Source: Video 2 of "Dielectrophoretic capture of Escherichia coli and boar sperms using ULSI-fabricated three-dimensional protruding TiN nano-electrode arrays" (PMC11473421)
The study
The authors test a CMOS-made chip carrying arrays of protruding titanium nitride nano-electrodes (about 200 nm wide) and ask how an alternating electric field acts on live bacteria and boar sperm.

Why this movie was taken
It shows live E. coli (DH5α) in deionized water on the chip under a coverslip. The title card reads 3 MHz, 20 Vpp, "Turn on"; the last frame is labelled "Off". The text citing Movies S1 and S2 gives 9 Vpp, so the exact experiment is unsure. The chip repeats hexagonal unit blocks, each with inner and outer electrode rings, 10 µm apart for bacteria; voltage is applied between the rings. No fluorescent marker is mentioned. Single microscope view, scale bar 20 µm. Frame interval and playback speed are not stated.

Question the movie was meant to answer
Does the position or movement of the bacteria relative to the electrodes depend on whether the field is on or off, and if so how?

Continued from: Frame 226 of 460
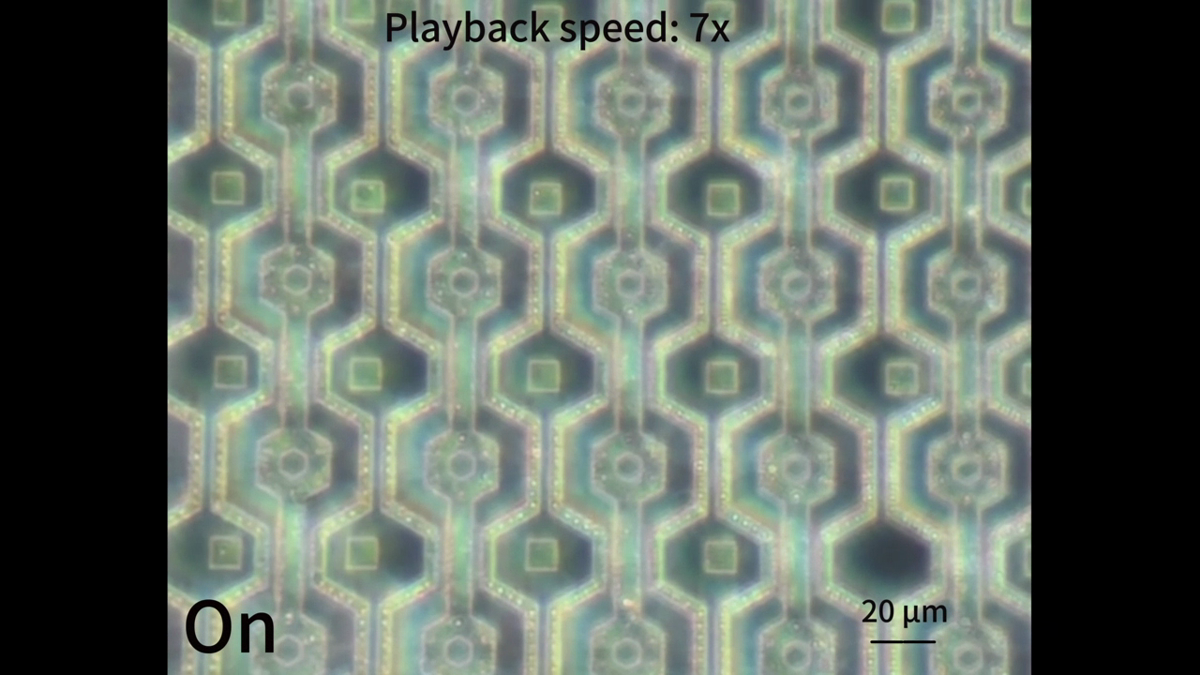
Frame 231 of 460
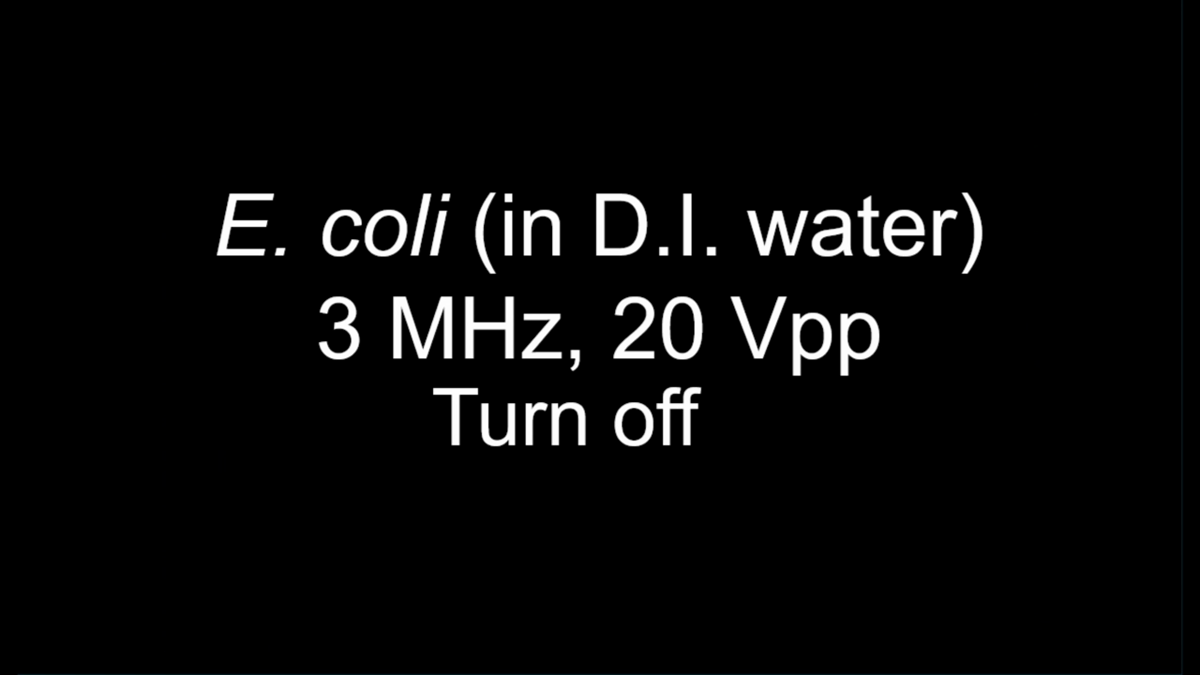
The bacteria are out of view: this is a title card announcing "Turn off" at 3 MHz and 20 Vpp, so it shows no release. The next footage may be a separate recording, and any difference across the card need not be a response to switching the field off.

Once the voltage stops, the induced charge on each cell should relax within microseconds, removing the dielectrophoretic pull and any field alignment. Cells held only by that pull should then jiggle, turn and spread from the rings at Brownian pace, about 3 µm along any axis in 12 s, or faster if they swim. Rods stuck through their outer-membrane surface would stay, as would bare electrode tips.

Cells might also stay if the field damaged them. With 20 Vpp across 10 µm, the average peak field is about 1 MV/m and stronger at the tips, so some membrane permeabilization is possible, though nothing seen so far shows it.

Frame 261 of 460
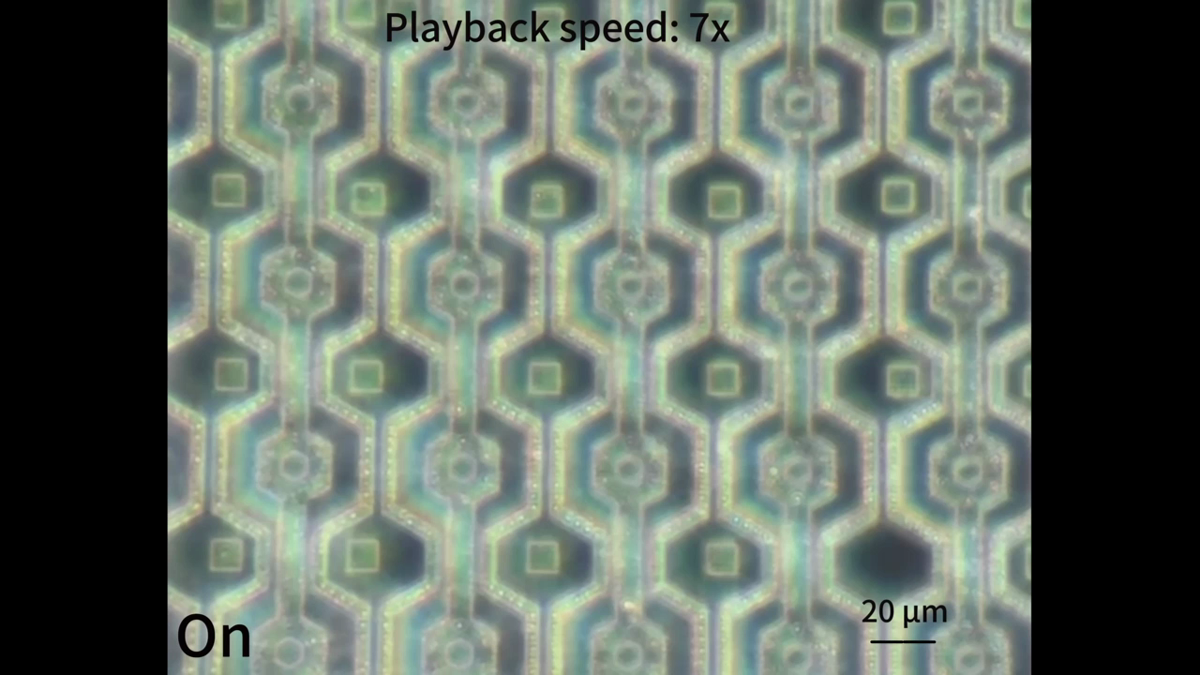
The field is labelled as still on, and the bacteria appear to be in the same held arrangement as before the card; this view is the baseline for release, not its result. The dark spaces around the central squares hold almost no haze, while fine bright points sit along the outer tracks and specks dot the inner hexagons.

Cells held by positive dielectrophoresis would give that distribution, with rods at the strong-field tips and little left in the weak-field water. The points themselves are poor evidence for cells: most, on the inner hexagons as well as the outer tracks, sit where faint points already lay before the field, so many are bare tips or other fixed structures. The emptied spaces are the better sign. A few specks lie away from the rings, on connecting strips and central squares, and are probably stuck cells or debris.

The useful comparison is now within this clip: after the label changes, held rods should start to move around the rings and only then spread back into the dark spaces, while tips and stuck cells should stay.

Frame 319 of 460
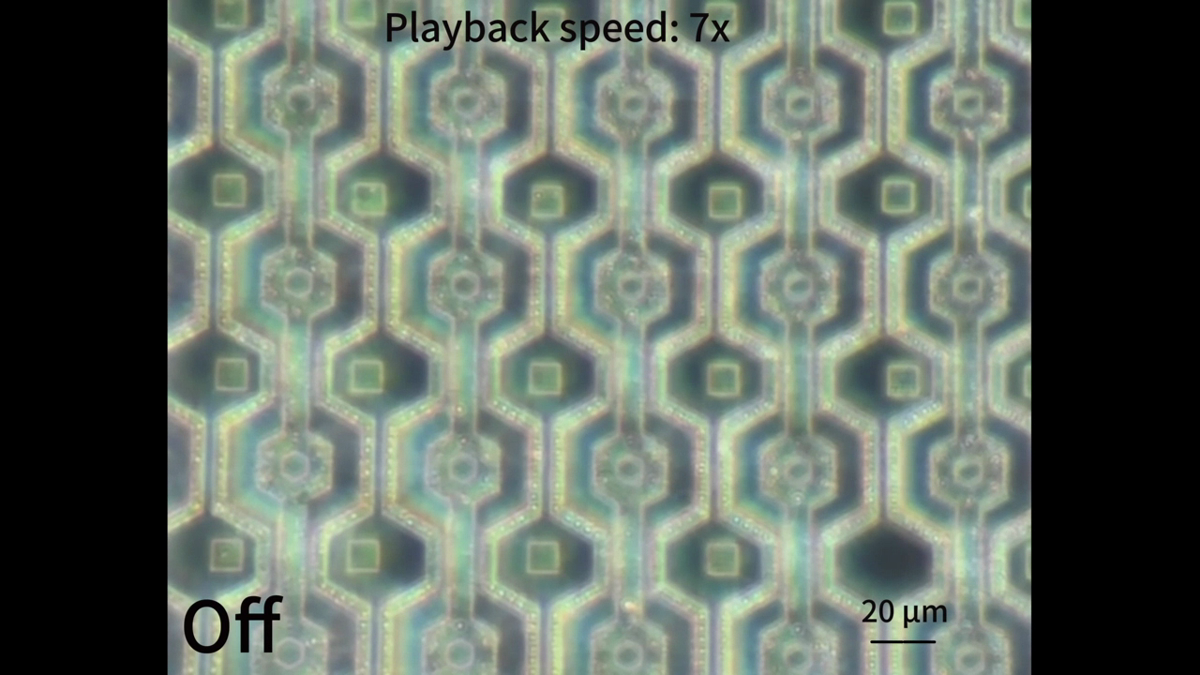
The bacteria stay held through the rest of the field-on footage and are only now being let go. For about 13 s of real time, if playback is 30 frames per second, the view is almost motionless, with movement over the inner hexagons at about 15% of its level before the field. The dark spaces around the central squares stay clear.

The label changed to off just one frame before this view, so any trapping force has been absent for less than half a second. Losing the induced charge should remove the dielectrophoretic pull almost at once, but leaving a tip takes longer: a freed rod would diffuse only about 0.6 µm along any axis in this time, and less beside the surface, where drag is higher. The rings therefore still look as they did under the field, with only a first slight stir.

Slow Brownian release, stuck cells and bare electrode tips all remain possible.

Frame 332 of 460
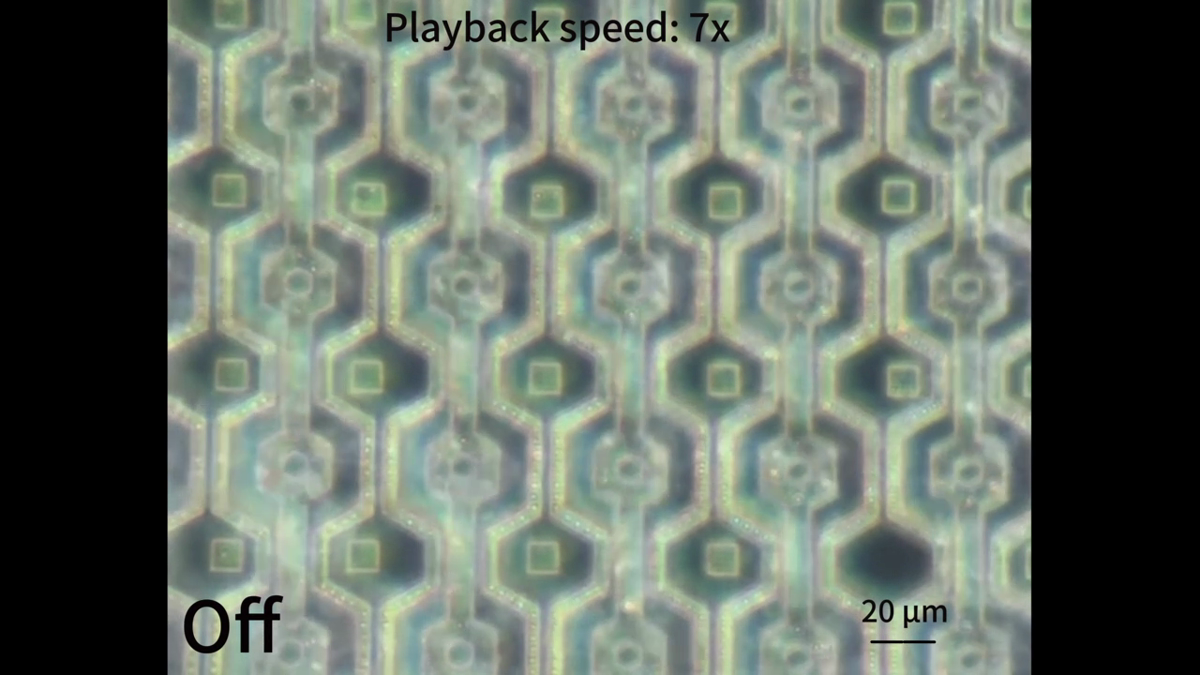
The bacteria are released and start wandering again. Motion over the chip rises about sevenfold within roughly half a second of the label changing, if playback is 30 frames per second, and stays high. Pale patches swell and shift over the inner hexagons, the gaps between the rings and the connecting strips, and they blur the fine points there.

The cells come back to life where they were held: the dark spaces around the central squares remain clear and nearly motionless except at their rims. Only thermal motion acts once the polarizing field is gone, and diffusion would carry a rod roughly 1.5 µm along any axis in these 3 s, enough to lift it off a tip but not to cross a space. Cells that the field had pushed high above the chip could hardly return so fast, so they were probably held close to the rings, as positive dielectrophoresis predicts.

The edges of the central squares stay crisp, so this is not defocus. No single rod can be followed, and the points that persist are better read as tips or stuck material.

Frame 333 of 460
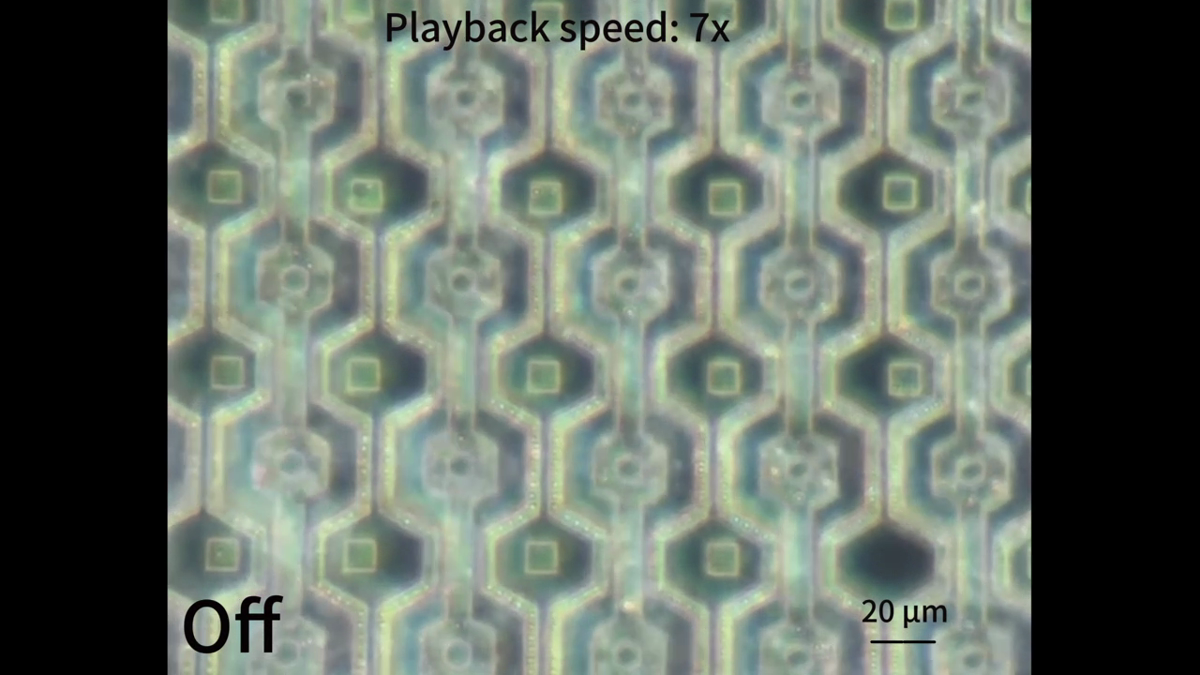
The bacteria probably go on jiggling around the rings in this single-frame step, about a quarter of a second of real time if playback is 30 frames per second, but the step is too distorted to measure their movement. Part of the chip image shifts by roughly 1–2 µm while the rest moves less, and the specks go with it, so this is image distortion, not cells moving together. Even after allowing for it, the view changes more than in a step under the field, so nothing suggests that the cells have become still again.

A freed rod would diffuse only about 0.4 µm along any axis in this time. The few bright specks still beside some inner hexagons keep their places on the rings and could be stuck cells, bare tips or rods that have not yet left. The dark spaces around the central squares remain clear.

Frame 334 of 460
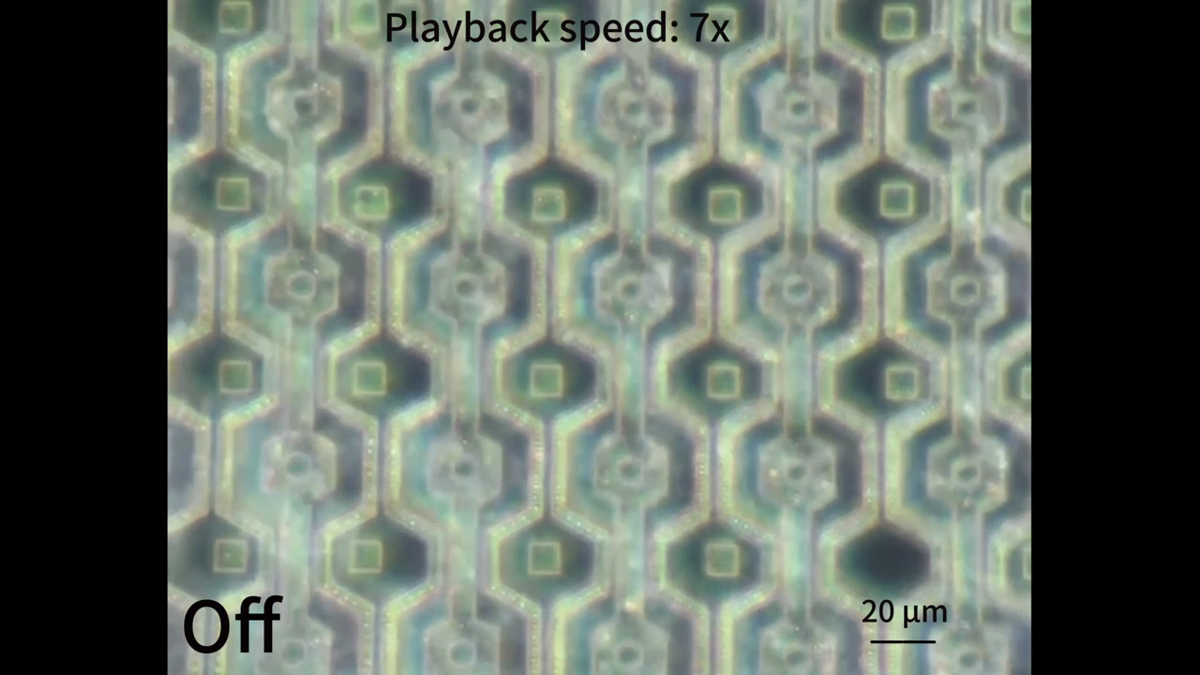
The bacteria cannot be followed reliably in this single-frame step, about a quarter of a second of real time if playback is 30 frames per second. The chip image itself moves by roughly 2–3 µm on one side and slightly the opposite way on the other. The specks move with it, so this uneven shift is image distortion, not flow carrying cells.

A freed rod would diffuse only about 0.4 µm along any axis in this time, well below that distortion, so only displacement relative to the electrodes can count as movement. The pale patches still lie over the inner hexagons, gaps and connecting strips, and the dark spaces around the central squares are still clear, so the distribution left by the field has not been undone.

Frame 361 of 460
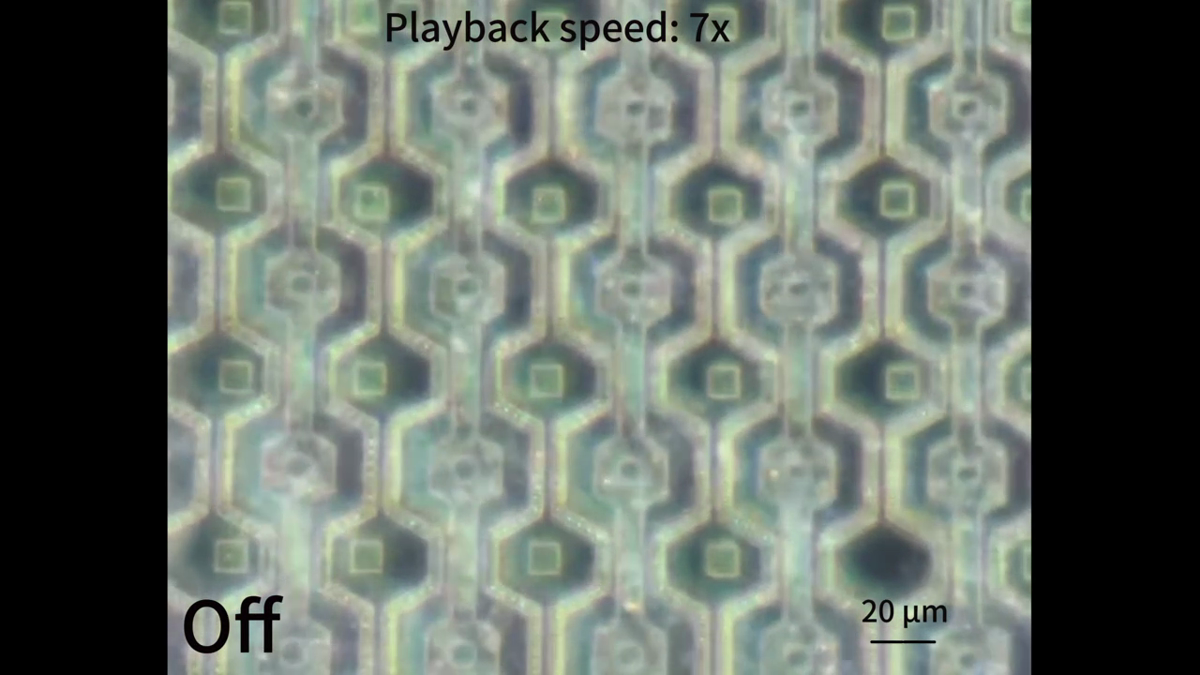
The bacteria keep jiggling around the rings and spread into the water just above the chip. Over about 6 s of real time, if playback is 30 frames per second, haze builds up over the inner hexagons and gaps until the inner hexagons are as bright as before the field, and motion there is now livelier than it was then.

The dark spaces around the central squares tell the other half of the story. Their rims flicker, but their centres are still nearly motionless, although they shimmered as much as most of the chip before the field. The field has therefore moved cells, not merely paused them: it emptied the weak-field spaces and left the cells around the electrode rings. A general change of focus would not spare these spaces.

Diffusion would carry a rod about 2 µm along any axis in this interval, and about 3 µm since "Off", too little to reach the middle of a space. The patches shift with no shared direction, as expected for wandering cells rather than flow, but no single rod can be followed.

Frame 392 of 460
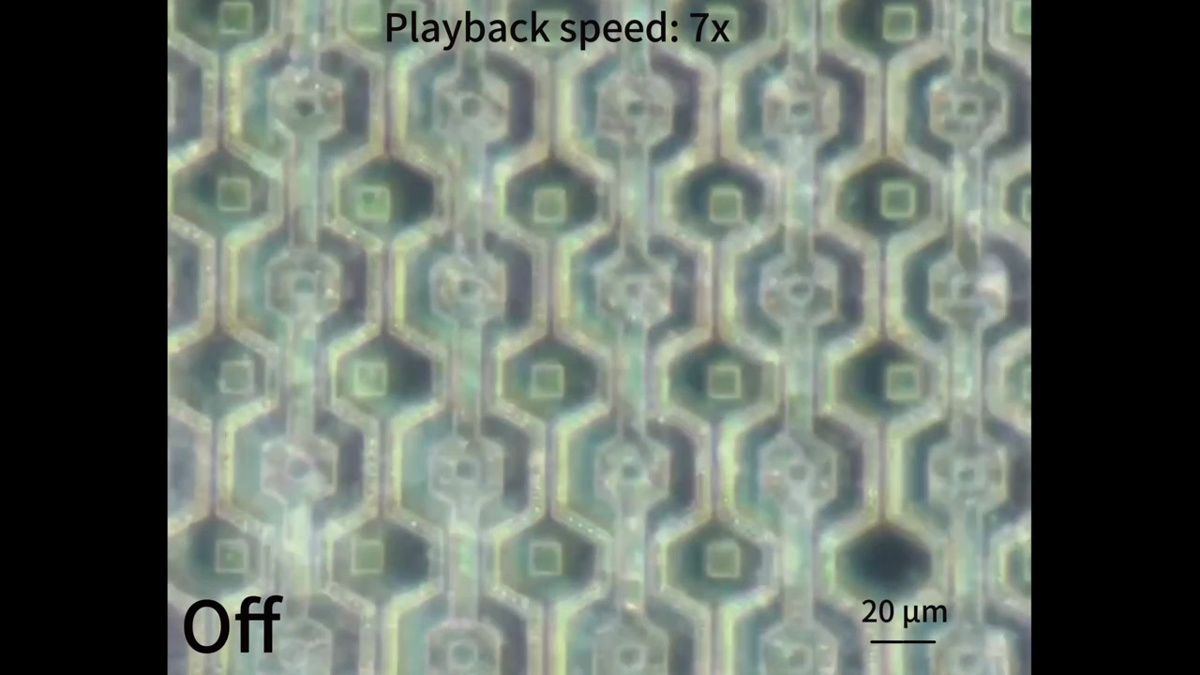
The bacteria are wandering freely in the water above the chip, but the arrangement the field imposed has not yet been erased. Pale patches over the connecting strips and inner hexagons change shape and place from moment to moment without a shared direction. Motion is beginning to spread inward from the rims of the dark spaces around the central squares, while their centres are still only about a third as lively as before the field. Cells diffusing back from the rings would refill the spaces in just this order.

A larger pale patch, roughly 10 µm across, appears at one side of an inner hexagon within about the last second, at an assumed 30 frames per second. It is too wide for one focused rod, and diffusion alone could hardly bring it in from far within the plane. It may be an out-of-focus cell, a clump or debris.

The regular outer-track points persist where the haze is thin, so most are probably electrode tips.

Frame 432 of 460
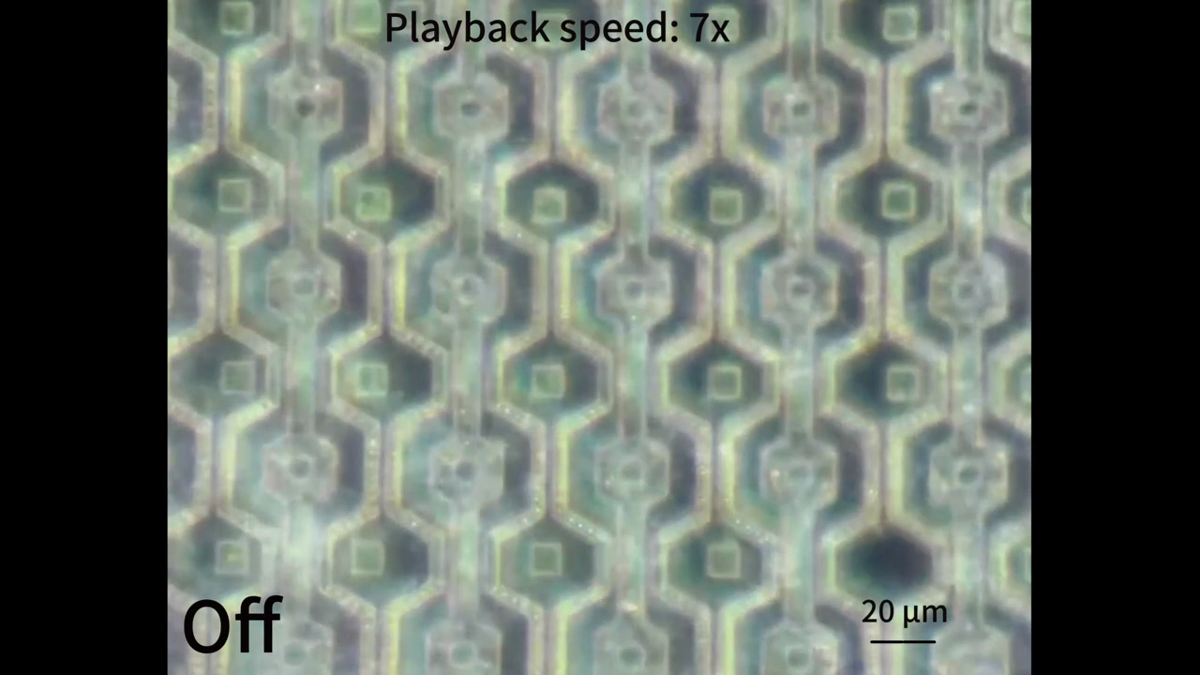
The bacteria continue to wander independently and are slowly refilling the spaces the field had emptied. Over about 9 s of real time, if playback is 30 frames per second, motion in the centres of the dark spaces around the central squares rises to about half of its level before the field, and their haze thickens. The rims hardly change. A free rod would diffuse about 2.5 µm along any axis over this interval, so a slow, inward refill is what Brownian motion should give. Swimming cells, which typically cover 10 µm or more per second, would have filled these spaces almost at once, so most cells here are probably not swimming.

The large pale patch at one inner hexagon breaks up, brightens again at the same corner and then fades. It may be loosely tethered material rather than a cell passing by. A compact bright spot on a neighbouring strip stays in place throughout, as a stuck cell or debris would.

The outer-track points largely persist, supporting electrode tips.

